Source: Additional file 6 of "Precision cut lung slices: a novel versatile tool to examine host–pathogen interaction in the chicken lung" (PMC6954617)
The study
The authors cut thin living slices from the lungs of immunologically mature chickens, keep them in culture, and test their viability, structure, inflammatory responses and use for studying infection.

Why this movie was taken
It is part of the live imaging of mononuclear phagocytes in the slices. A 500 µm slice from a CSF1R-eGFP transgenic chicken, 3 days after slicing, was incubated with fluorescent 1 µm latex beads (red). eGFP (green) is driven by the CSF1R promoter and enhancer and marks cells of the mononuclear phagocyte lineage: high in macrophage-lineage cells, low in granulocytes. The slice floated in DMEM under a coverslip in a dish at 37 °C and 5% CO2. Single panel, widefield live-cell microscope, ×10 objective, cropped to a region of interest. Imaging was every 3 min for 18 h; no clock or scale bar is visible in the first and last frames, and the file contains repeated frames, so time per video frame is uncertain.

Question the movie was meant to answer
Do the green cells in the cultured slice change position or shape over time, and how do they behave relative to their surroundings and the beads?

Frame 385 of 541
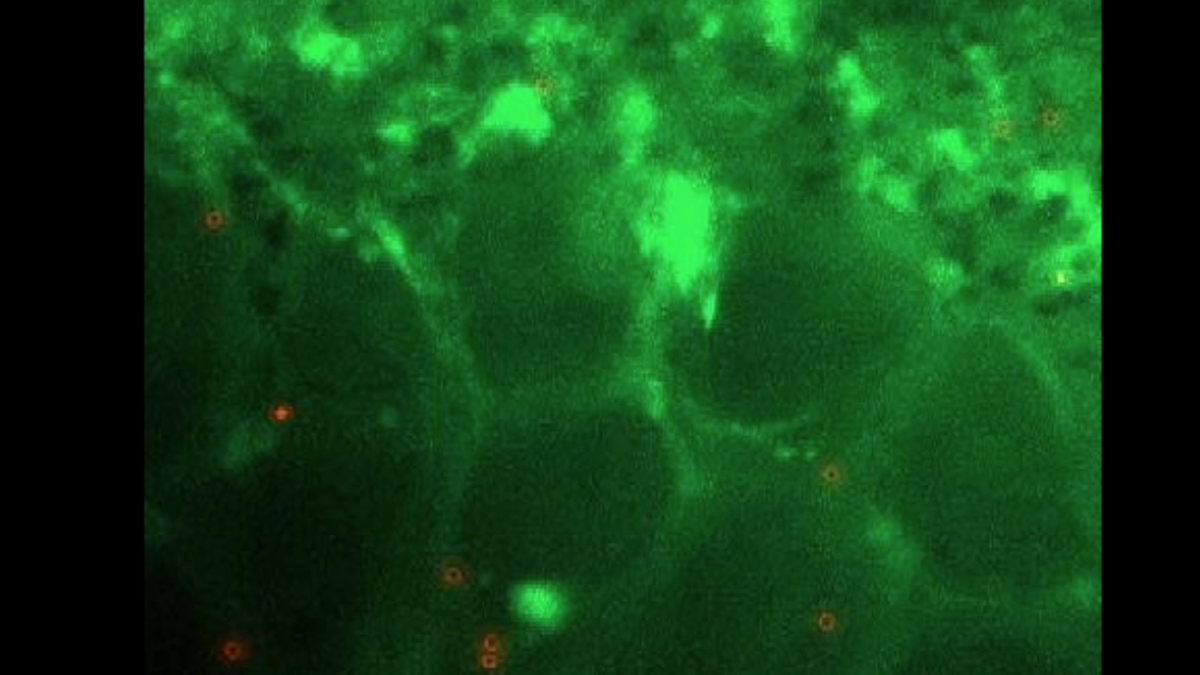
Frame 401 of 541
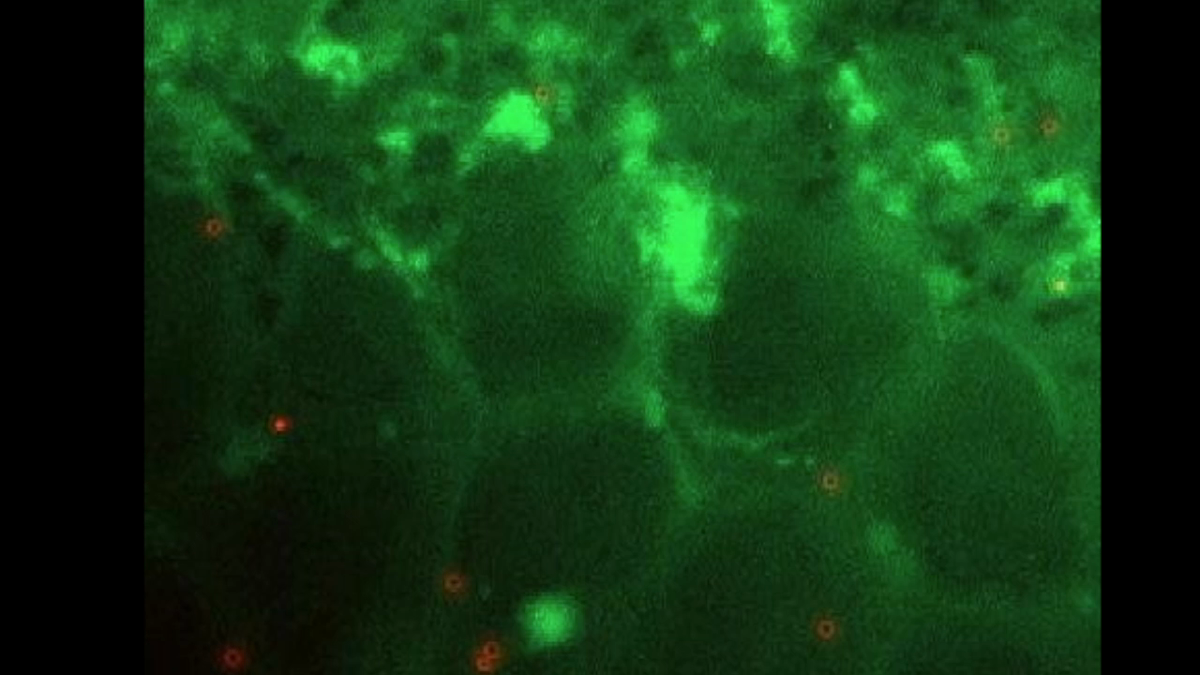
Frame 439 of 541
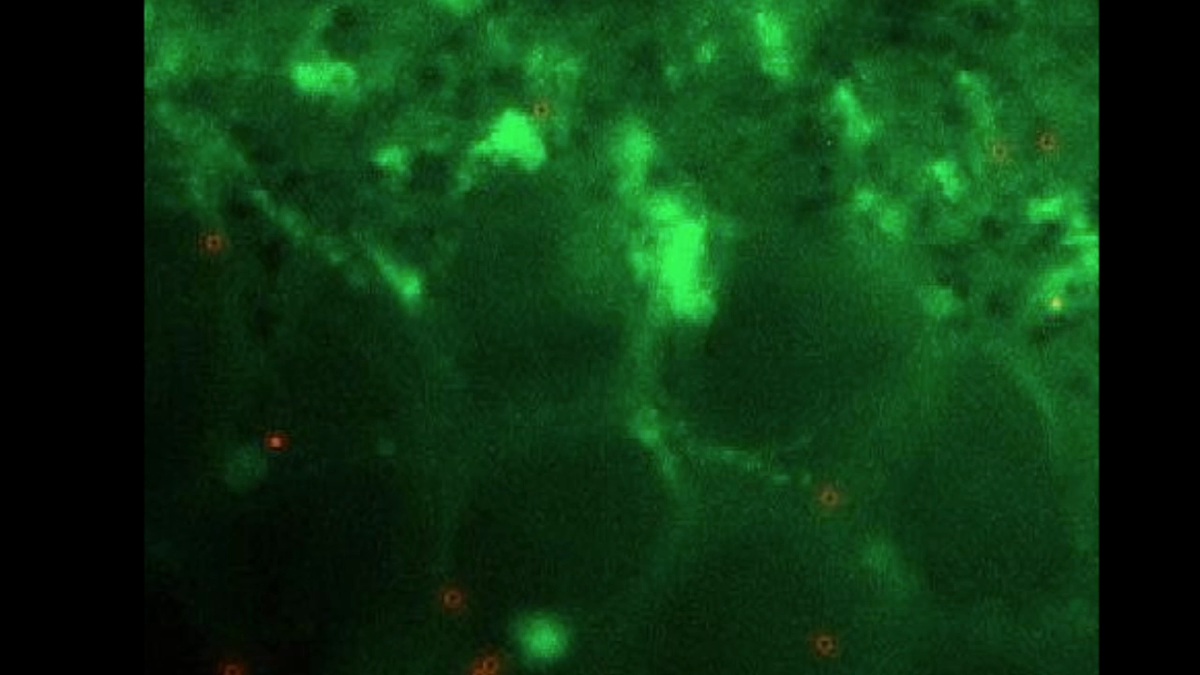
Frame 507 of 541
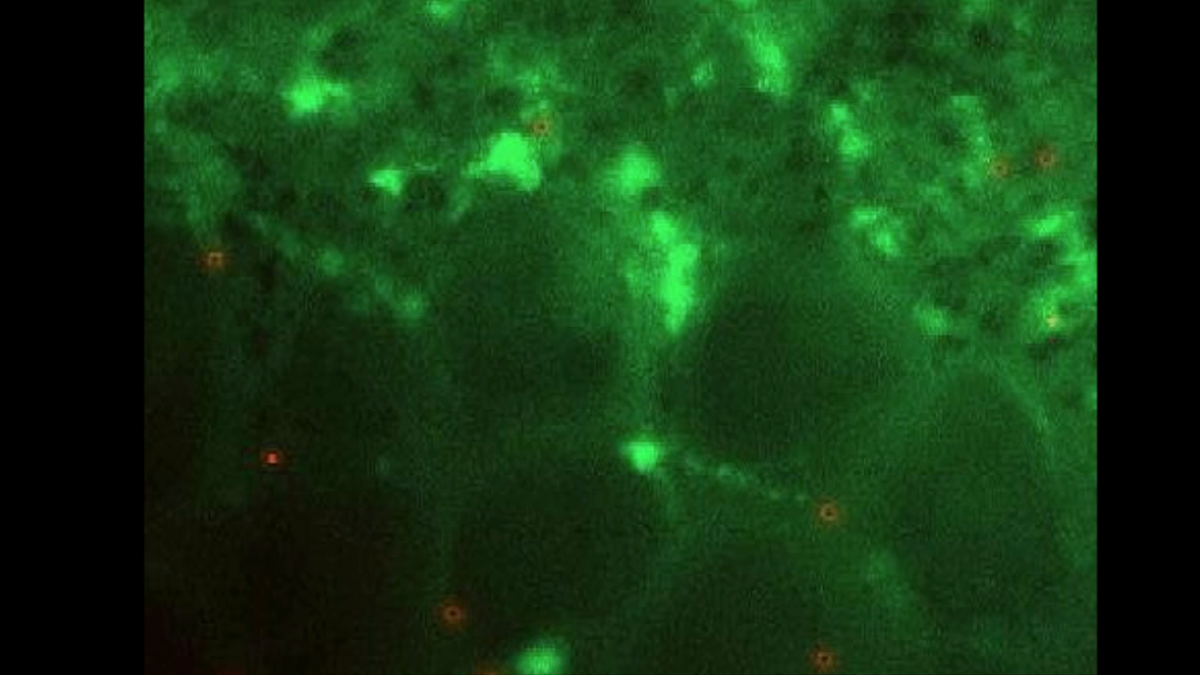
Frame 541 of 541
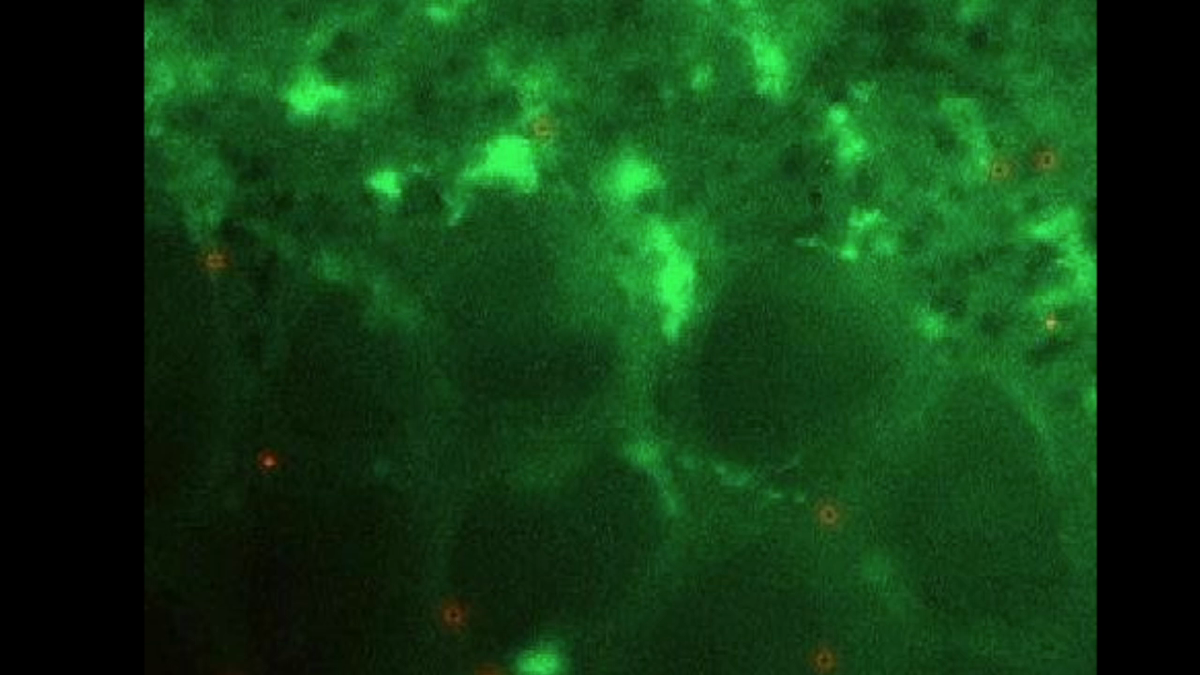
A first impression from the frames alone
One macrophage-lineage cell leaves a cluster, crosses an atrium, calls at a junction and moves on. Seen: a dim round body stands free in the atrium at 463, lies near the septum at 479, coincides with a bright junction at 494-507, and is a separate body on the other side of the junction at 525. My notes followed it image by image, with a reversal, while neighbouring beads kept their places. Known: avian respiratory phagocytes can move onto the airway surface when challenged. Inference: this is amoeboid patrol by a minority motile cell among otherwise anchored cells, in tissue already three days in culture. It could be a macrophage, a dendritic-type cell or a dim granulocyte.

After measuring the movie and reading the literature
One immune cell wanders across a lung air space
In one cultured slice of chicken lung, one fluorescent immune cell appears at the edge of a bright clump, wanders over a dark air space and back, pauses at a wall junction and moves on, while beads and tissue nearby shift only slowly.

One cell in one movie was followed, so what follows is a case, not a rate. Its depth, identity and cause of movement could not be tested on these files.

The first reader was right about what happens on the screen. A green nub appears on the lower right edge of the central cluster at frames 444-449. From 451 it is a separate body over the dark atrium. It moves right and down until 459, turns back to the septum by about 481, runs down it and sits on the bright junction at 489-511. By 516 it is plainly separate on the other side. It stretches along the next wall at 531-533 and blurs out.

One crawling cell is the best reading. The track has no gaps over 38 distinct images. Its path is about 660 px, with 26 of 37 steps at or above 10 px; seven clear beads moved 13-17 px in steps of about 1 px, downward with the septum. An unseeded linker picked it as the movie's longest track. Reversal, a 10-image stop and stretching argue against drift or debris.

Some measurements do not fit perfectly. The cell's signal is 60,000 before the junction and 62,000 just after, but varies by about 30% over the episode. Total green at the junction gains more than the free cell's signal, so sharper focus or the resident structure contributes, and an exchange of cells there is not fully excluded. Competing signals grow late, and the last two images place the cell poorly.

The interpretation goes too far in three ways. A cell passing behind the clump would look like one leaving it. The lungs were agarose-filled and the image is one widefield plane, so the cell may be on a wall, in gel or on the cut face. And 'patrol' and 'calls at' name purposes. 'Otherwise anchored' also fails as a count: another green process extends at 528-541, and my census of movers failed its positive control. Of three other movies opened, none shows this itinerary and one shows independent motility.

The file holds 217 distinct images: 10.8 h at 3 min, or 5 min each for 18 h. The episode lasted about two to three hours.

The source paper says such cells were imaged migrating, citing this movie. Mouse explants show lung phagocytes moving between alveoli and over their lumen, and bird macrophages are held to reach the airway surface. What is left is one chicken example of known behaviour.

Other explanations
1. Two or more cells changing focus or exchanging places, most plausibly at the junction, about 10%. For: widefield; a resident green structure is always there; the junction gain exceeds the free cell's signal; later residuals are higher. Against: image-by-image continuity into and out of the junction, no second free body over the air space, and signal in 516-526 (62,000) like that before (60,000).
2. Passive debris or a cell carried by flow, about 4%. For: round at times, slice in fluid, no killed-cell control. Against: reversal, stop and elongation. Settled beads test tissue movement more than fluid flow.
3. Tissue drift or focus change alone, below 1%: beads and septum move 13-17 px downward, the cell about 660 px in several directions.
4. Granulocyte or dendritic-type cell rather than macrophage: untested and cannot be excluded; brightness depends on focus.

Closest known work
Nearest: PMC4521583 (passages read). Explanted mouse lung, two-photon: monocytes go back and forth between alveoli; alveolar macrophages survey the lumen at 2 ± 1.5 µm/min with high arrest. Same: motile lung phagocytes with stops and reversals. Differs: mouse, many cells, depth resolved. What is left as new is one chicken track in a cultured slice.
PMC6954617 (passages read): same movie, described only as migrating cells.
PMC4910195 (passages read): avian macrophages lie below atrial epithelium and are held to transmigrate when challenged, from lavage; no live track.
PMC6389226 (passages read): CSF1R+ cells in chicken interatrial septa and infundibula, fixed; macrophages and dendritic cells not separable by its markers.
PMC6967599 (passages read): CSF1R-high macrophages, low or negative heterophils; no live track in the passages.
PMC4197536: abstract only, reporter specificity.

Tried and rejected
A drift-corrected linker missed the known cell, so its finding of no other long tracks is not counted; the number of motile cells is therefore unknown. The bead trackers in checks slid off their beads and were replaced by; in a check, seven lower-contrast bead tracks were not used because some jumped (to 30 px). Long tracks in Additional file 7 were not accepted because tissue deforms. Red in the cell, about 7-25% of green with no visible bead ring, was not taken as uptake. No micrometre speeds: no scale bar, video resized.

